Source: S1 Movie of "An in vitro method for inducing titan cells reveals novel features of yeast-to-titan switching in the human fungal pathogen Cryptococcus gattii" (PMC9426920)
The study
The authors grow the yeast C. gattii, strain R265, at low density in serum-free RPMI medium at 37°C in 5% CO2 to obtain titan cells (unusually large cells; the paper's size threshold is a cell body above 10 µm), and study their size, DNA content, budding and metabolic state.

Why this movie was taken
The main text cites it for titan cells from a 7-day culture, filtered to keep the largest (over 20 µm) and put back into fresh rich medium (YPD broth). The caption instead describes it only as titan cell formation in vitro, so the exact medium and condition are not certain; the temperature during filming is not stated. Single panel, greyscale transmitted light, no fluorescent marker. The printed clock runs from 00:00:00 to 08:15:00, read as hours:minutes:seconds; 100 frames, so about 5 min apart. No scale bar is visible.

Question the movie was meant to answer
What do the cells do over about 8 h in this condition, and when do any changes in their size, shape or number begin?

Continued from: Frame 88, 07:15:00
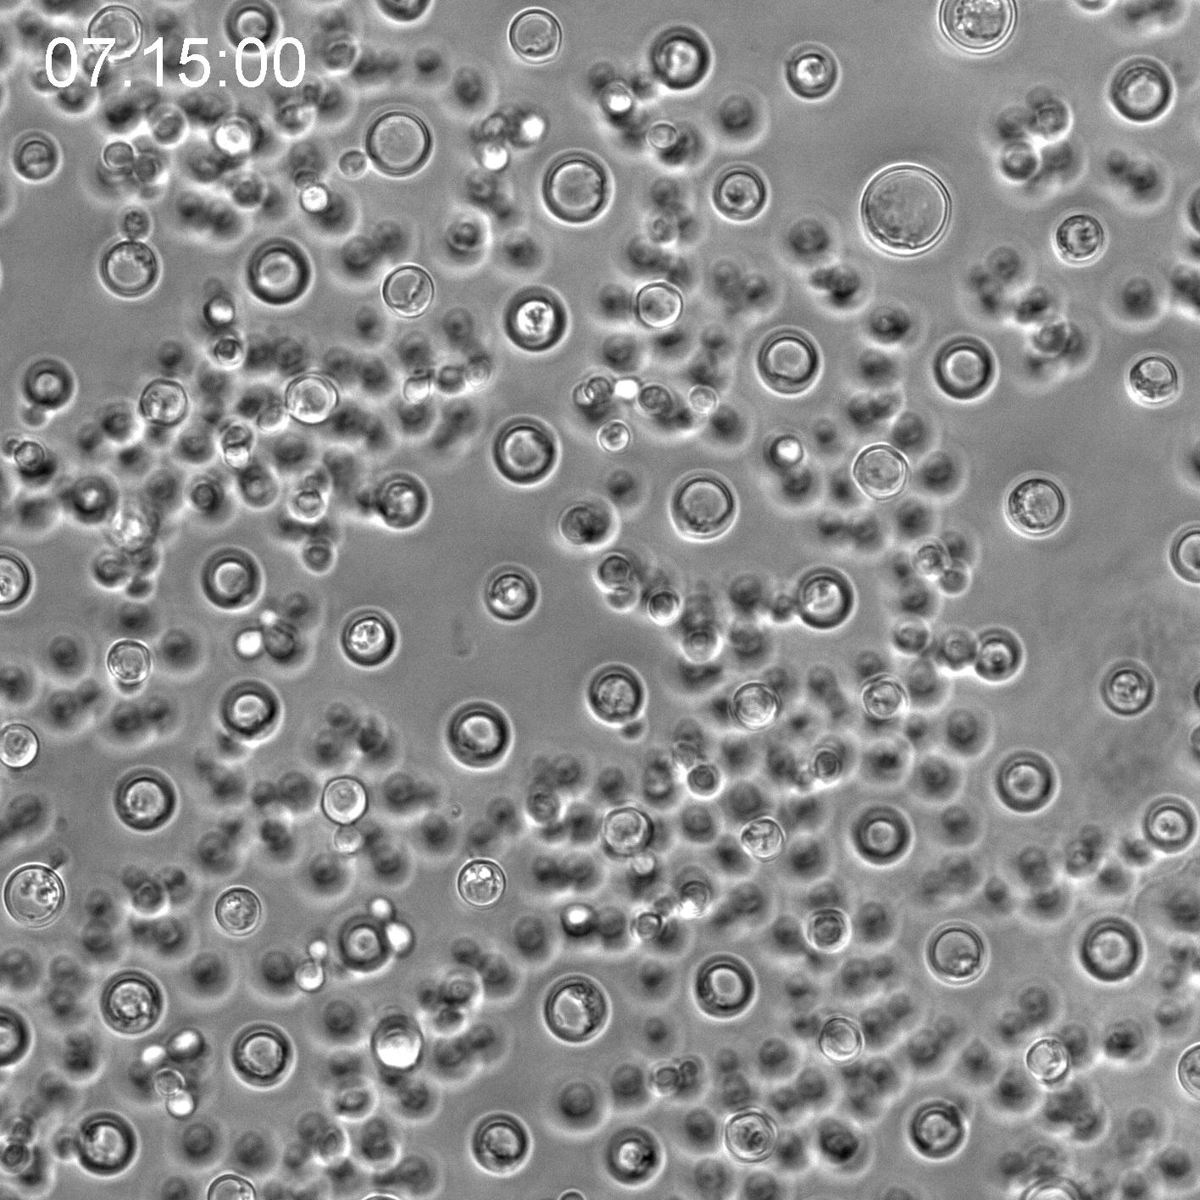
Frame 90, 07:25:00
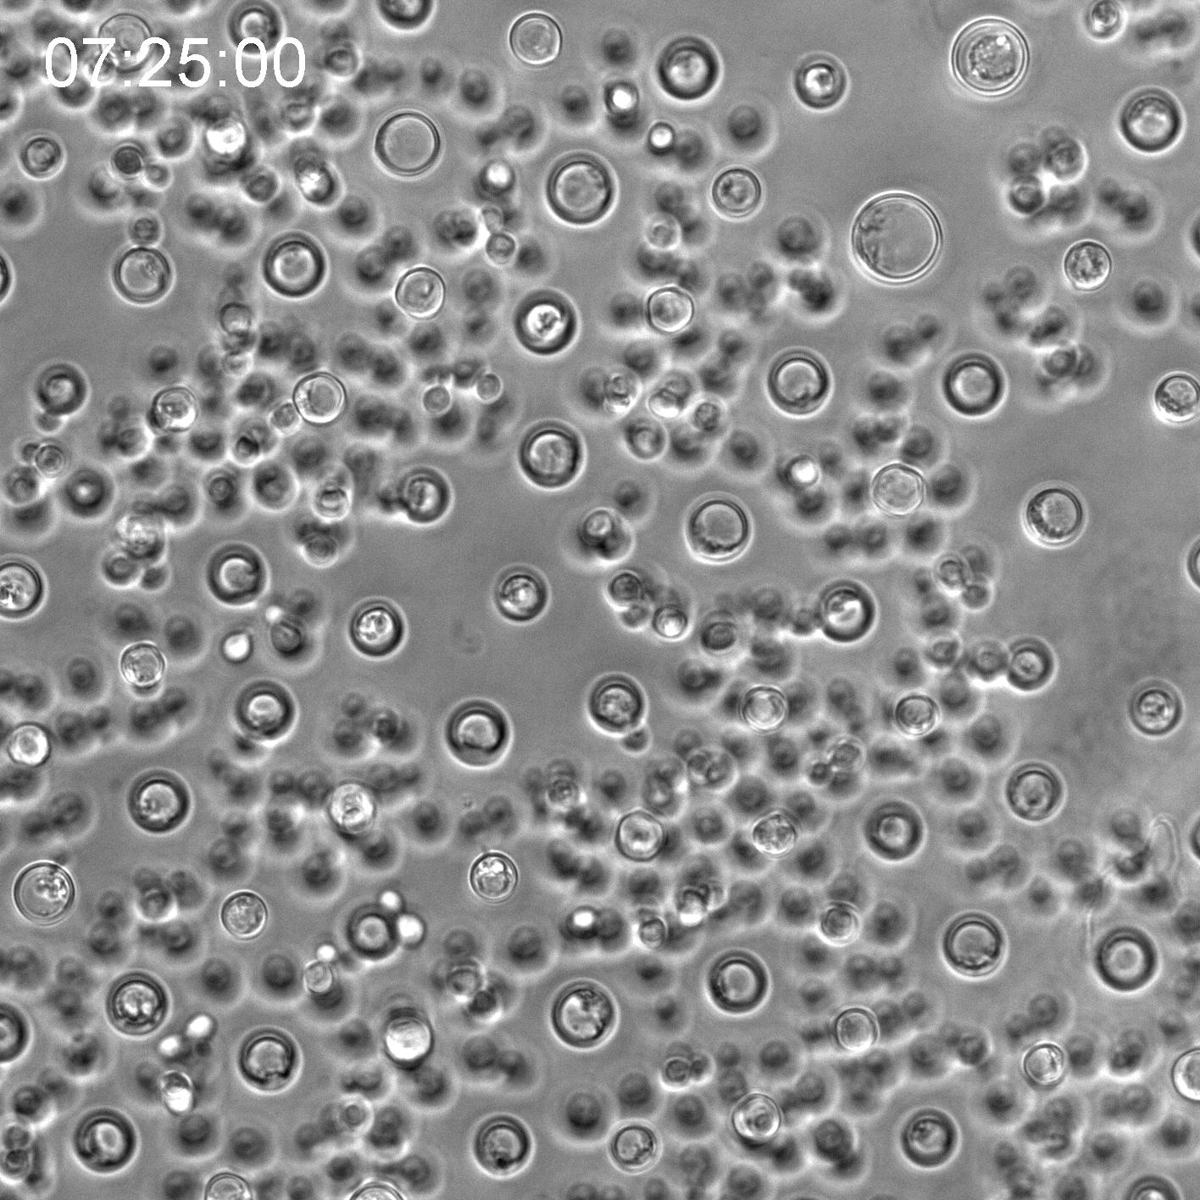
Mothers are now completing their last buds without replacing them, while the widest cell remains between rounds. Her edge shows no convincing bud through 07:25, and her width holds. That is about 25 minutes after her second release, when the previous round's projection was just becoming visible, so in her alone this is not yet evidence of slowing; an early bud could also be hidden above or below her. Her granules remain against the margin.

The fairly large, clear mother whose bud had reached a little under half her width is bare by 07:20, so release followed soon after the bud neared full size. Medium-sized neighbours lose theirs by 07:20 and 07:25, again probably through septum digestion and drift. At least one other medium-sized mother visibly enlarges a small bud without widening herself. Only about five of two dozen followed mothers still carry a bud, and none has started one since 07:00. Because the mothers were previously out of step and rebudded within minutes to tens of minutes, so many bare edges at once point to a shared slowing rather than a chance gap between cycles.

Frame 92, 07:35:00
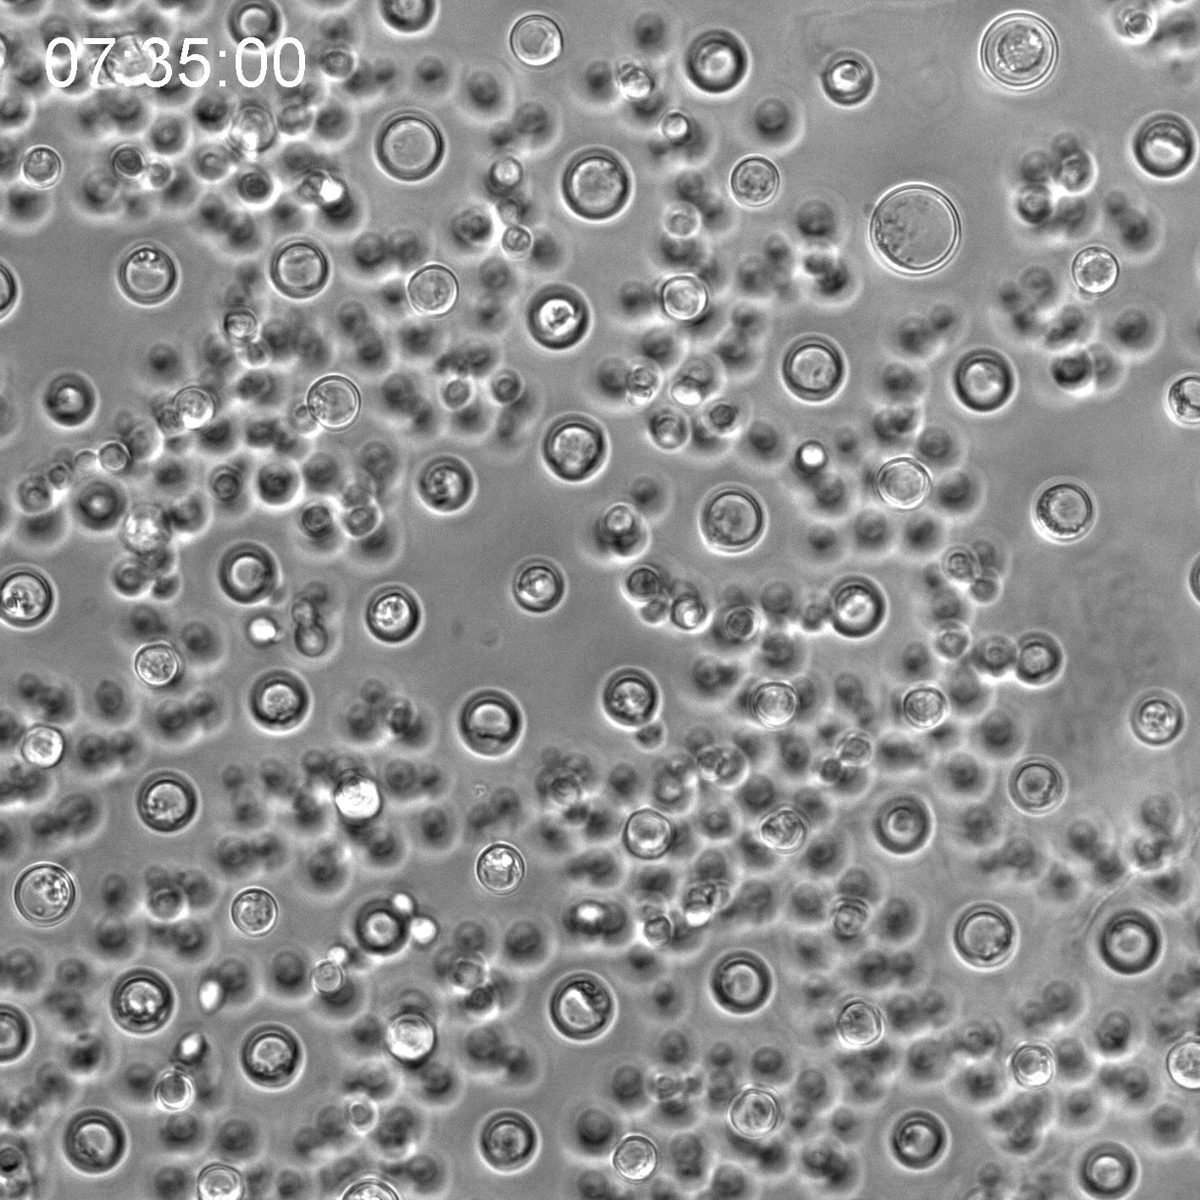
Several medium-sized mothers finish a budding cycle in this interval, and the widest cell still has no convincing third bud. A small, faint, out-of-focus body lies just outside her wall at 07:35, with no visible neck. It is more likely a small cell or particle at another depth than a bud. Her earlier bud emergences, at about 04:40 and 06:15, were about 95 minutes apart, so a new bud would be due around 07:50 if she kept that rhythm. Her width is unchanged.

Two medium-sized mothers lose their adjoining bodies by 07:30. A third still has a small cell beside her then but stands bare by 07:35, again probably through septum digestion and drift. Very few followed mothers now keep a bud: one has a small bud on a narrow neck, and another still holds the bud it has carried since about 06:15, far longer than the 45 minutes or so typical earlier, as if its cycle had stalled before separation. One small cell becomes a clear figure-eight pair by 07:35. It may be a daughter carrying her own bud, though rotation could have revealed a bud already there.

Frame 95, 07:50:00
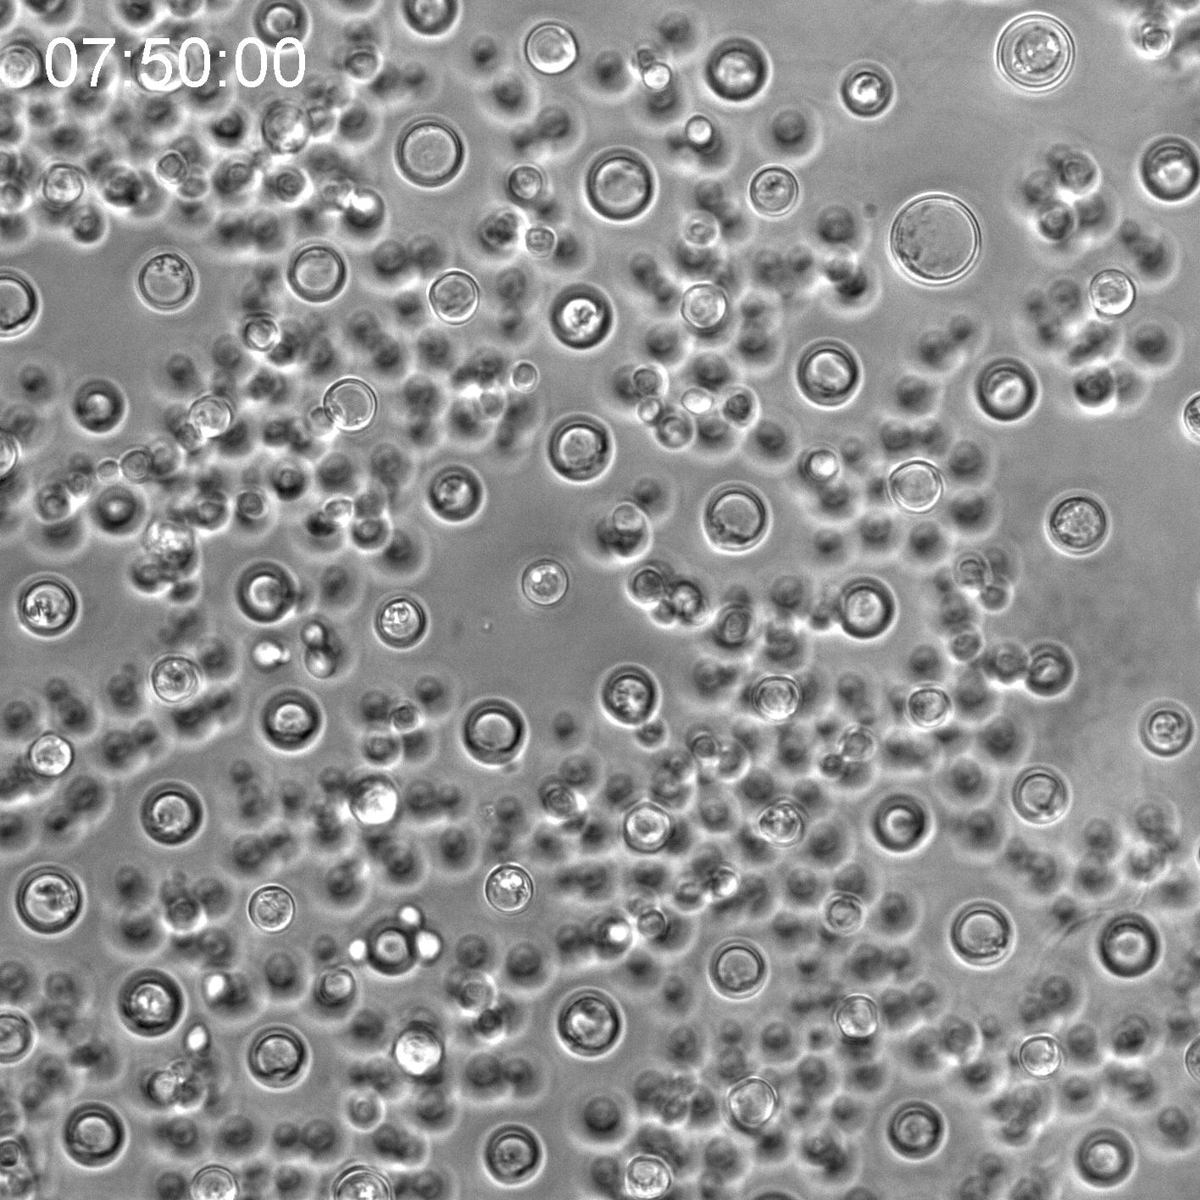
The widest cell still has no third bud: the faint body just outside her wall at 07:35 is clear of her by 07:40 and lies beside one of her free daughters by 07:50, so it was a loose body passing by. Her margin is smooth. About 50 minutes have now passed since her second release, twice the earlier gap, so she has probably paused, although a bud hidden above or below her remains possible. Her width is unchanged, so the delay has not become renewed enlargement.

Her neighbours point the same way. Of two dozen followed mothers only about three keep an adjoining body, and none has started a bud since 07:00, although most earlier rebudded within 10 to 40 minutes of a release. That makes a shared slowing much likelier than a gap between unsynchronised cycles. In *C. neoformans*, nutrient-starved cells stop unbudded (PMC8510536), so local depletion by the growing crowd is a reasonable guess, but nothing here reports nutrients. One medium-sized mother keeps her narrow-necked bud, which fills slightly. The small figure-eight pair moves as one unit throughout, strengthening the case that it is a daughter with her own bud.

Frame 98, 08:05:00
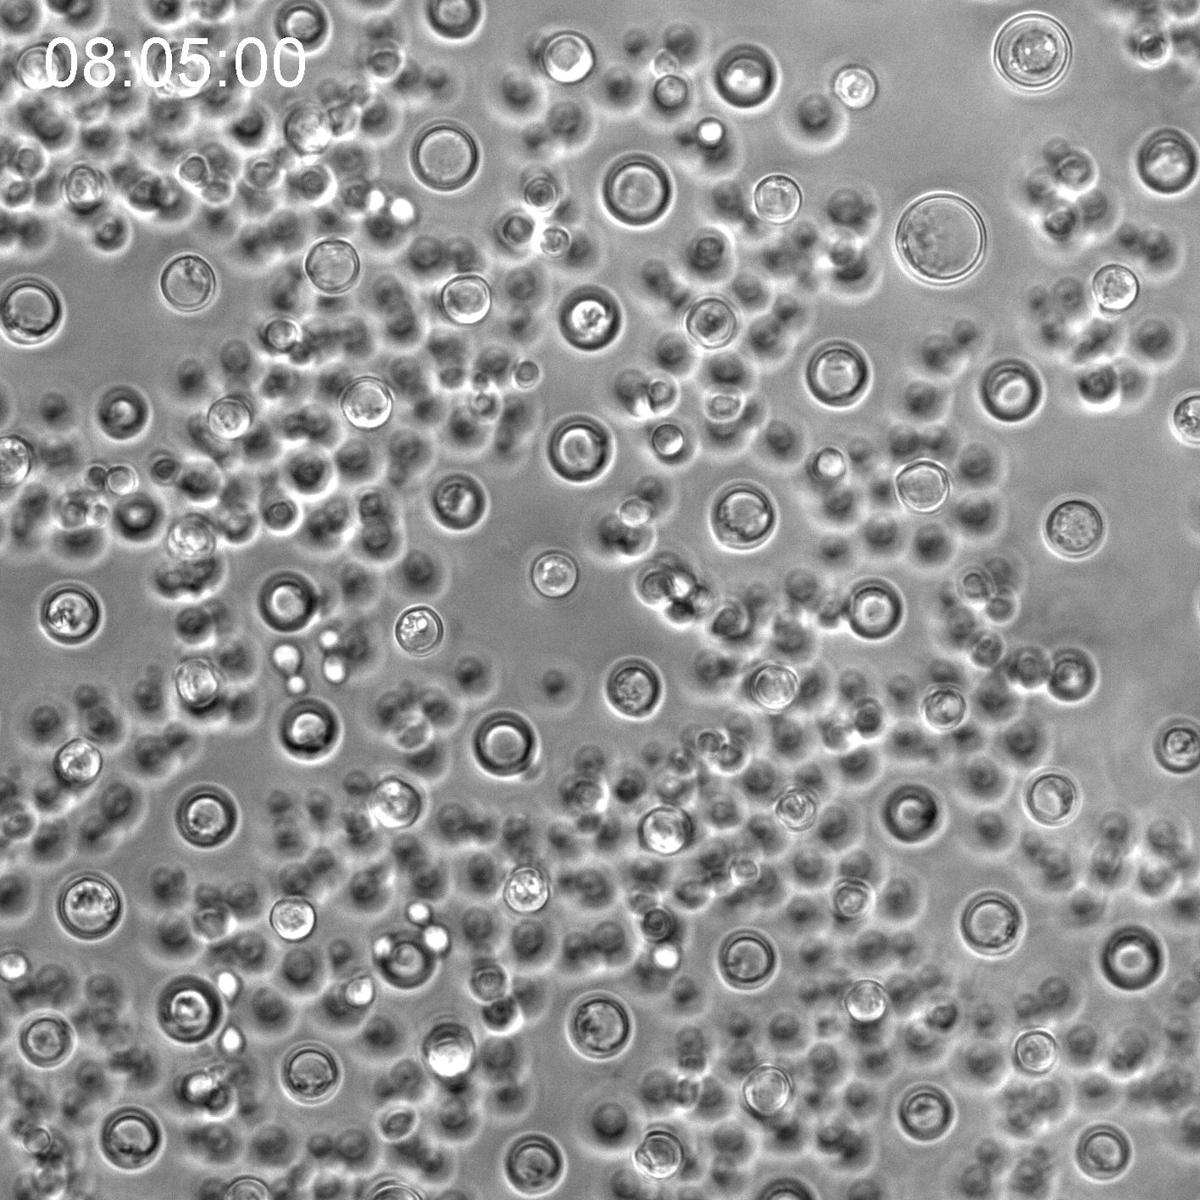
The larger mothers are now almost all unbudded, while some daughters probably continue to multiply. The medium-sized mother with the narrow-necked bud is bare by 07:55, about 55 minutes after that bud emerged, so cells already committed to a bud can still finish it; septum digestion probably freed the daughter. Another still holds the bud it has carried since about 06:15. No mother in focus starts a convincing new bud in these 15 minutes.

The widest cell stays smooth-edged and unchanged in width about 65 minutes after her second release, against 25 minutes before her previous bud. Her pause is therefore better supported, and it matches her neighbours. Local nutrient depletion by the crowd is one possible cause, but crowding itself or filming conditions could also act, and a bud hidden above or below her cannot be excluded.

Among the free small cells, one carries a slight projection at 07:50 that becomes a distinct smaller body by 08:05, consistent with a daughter budding, although the cell also rotates. A pair beside it stays together. If nutrients are limiting, they have not clearly stopped these smaller cells.

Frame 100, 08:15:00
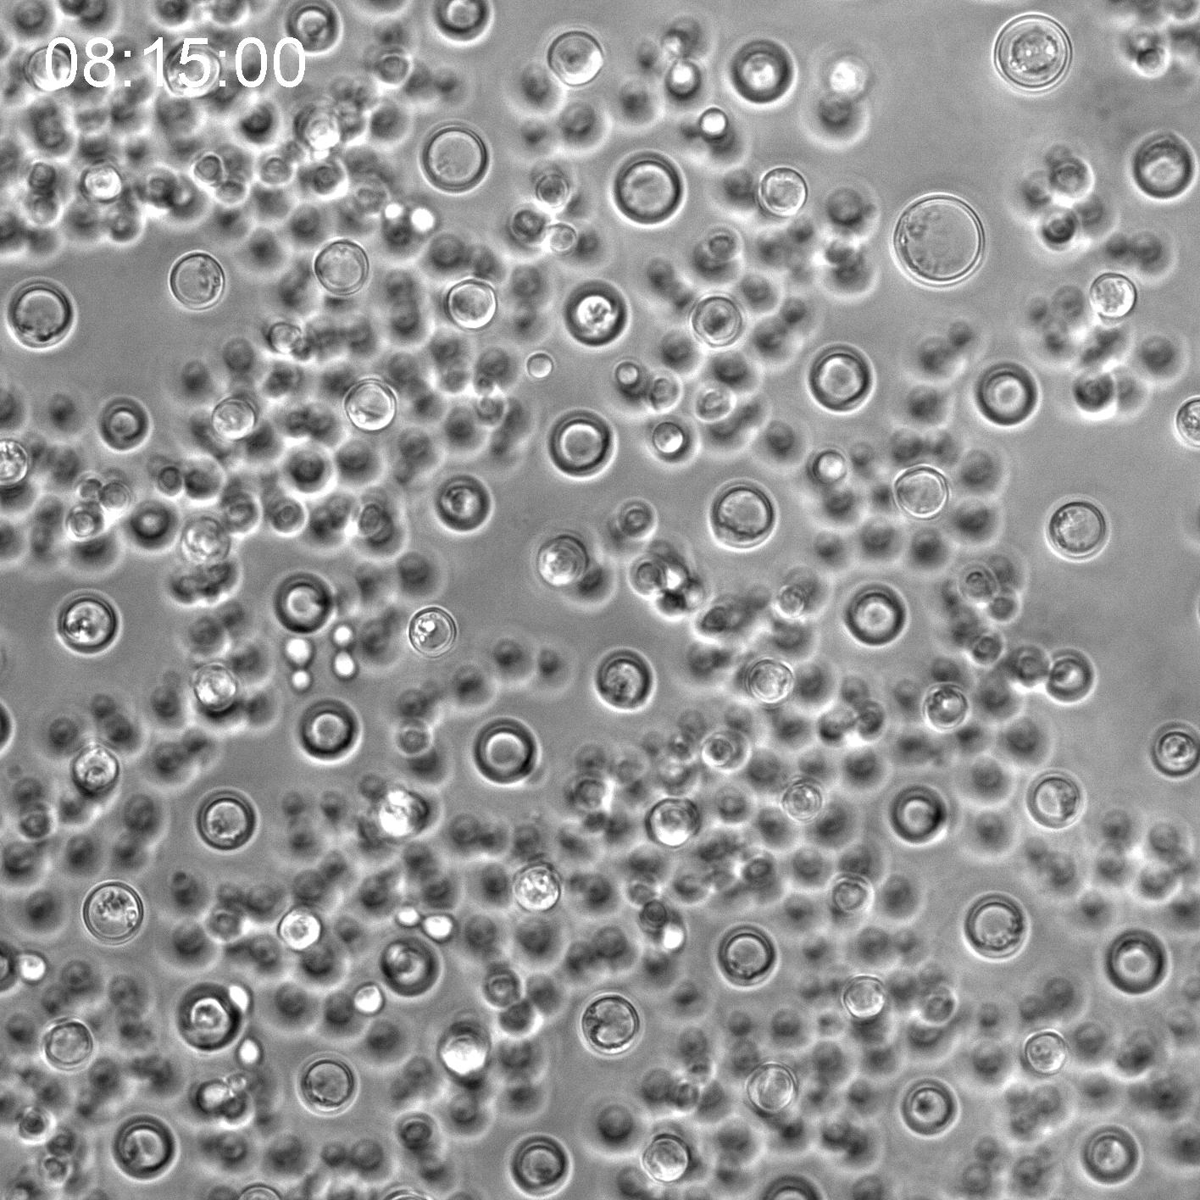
The larger mothers have almost stopped budding as the movie ends, and the smaller daughters remain the likelier dividing population. A mother that had held the same bud for nearly two hours is bare by 08:10, leaving only one of two dozen followed mothers with an adjoining body, and that one may be a neighbour in contact. No large mother in focus starts a convincing bud. The widest cell is still smooth and unchanged in width about 75 minutes after her second release, though buds above or below the focal plane could be missed. Near one medium-sized mother, two small pairs drift together without parting. In one, the smaller partner seems slightly larger by 08:15, perhaps a bud filling, though tilt could look the same.

Not every large cell took part: about six, most with coarse granular interiors, have shown no bud since 04:20 and may be dead or arrested.

Overall, budding began between about 01:20 and 02:00 and reached the widest cell before five hours, then yielded small daughters with little maternal enlargement. This fits nutrient-triggered re-entry into division better than titan formation. Drift prevents a growth rate. The late quiet is shared by too many previously unsynchronised mothers to be chance; depletion is the simplest guess.

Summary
*Cryptococcus gattii* mother cells that began single and almost all unbudded re-entered the budding cycle, made much smaller daughters, and then largely stopped. In budding yeasts, growth is directed to one wall site until a septum closes the neck and enzymes free the daughter. Minute projections appeared on a few cells from about 01:20 and clear buds by 02:00. Budding was widespread by 03:15, when small free cells were already present, and releases were seen directly by 04:20. Mothers then cycled out of step, about 50 to 80 minutes between releases. The widest cell showed a nub at 04:40 and had lost that bud by 05:50; its second bud lasted from about 06:15 to 07:00. Its own width hardly changed.

Large cells stayed similarly abundant from 04:45 while small cells accumulated in clusters, some probably by budding themselves. Of two dozen mothers followed, about 21 carried a bud at 05:35, 15 at 06:35, 8 at 07:15 and 1 at 08:15, and none started a new one after 07:00. About six other large cells never budded from 04:20 on. Early gains in cell number came mainly from cells drifting, and probably settling, into view. Fresh nutrients probably triggered the restart.

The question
The movie answers this partly. The cells make small daughters rather than visibly enlarging. Shape begins to change with budding between about 01:20 and 02:00, daughters are probably free by 03:15, and release is watched between 03:50 and 04:20. The frames from 04:40 to 07:00 show two full cycles in the widest cell, and 06:15 to 08:15 shows small cells accumulating while mothers of steady width stop budding.

This fits titan-like cells returning to rich medium better than titan formation, as the caption describes it. In *C. neoformans*, titan cells are known to produce smaller daughters with reduced DNA content (PMC5959070). The movie cannot confirm the medium, absolute sizes, DNA content or a growth rate. Drift prevents tracking before about 03:50, so slow early enlargement remains untested.

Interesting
1. Mothers of all sizes stop starting buds between about 06:00 and 07:00, after cycling out of step. Confidence in the stop is high, because one followed population goes from mostly budded to almost bare, although some buds could be hidden beneath cells. The cause is unknown: depletion, crowding or filming conditions. Starved *C. neoformans* cells arrest unbudded, mostly with replicated DNA (PMC8510536). Test it by flowing fresh medium over immobilised cells with a nuclear marker and focal stacks.

2. Daughters seem to bud while still far smaller than their mothers, so large size may not be inherited. One of the two cells beside the widest mother, probably her older daughter, carries a smaller body from 07:05. This is moderately likely, but overlap confuses pairs. Test it by tracing lineages in microwells and measuring daughter DNA content.

3. The widest cell started late, and granules persist at its budding margin after release, with both buds on that side. Size or ploidy may delay entry, and the granules could mark a retained growth site or cytoplasm displaced by a vacuole. Confidence is low: many mothers' daughters lie on a similar side, so flow or settling may contribute to the rows. Test it with vacuole, actin and bud-scar stains on immobilised cells sorted by size.

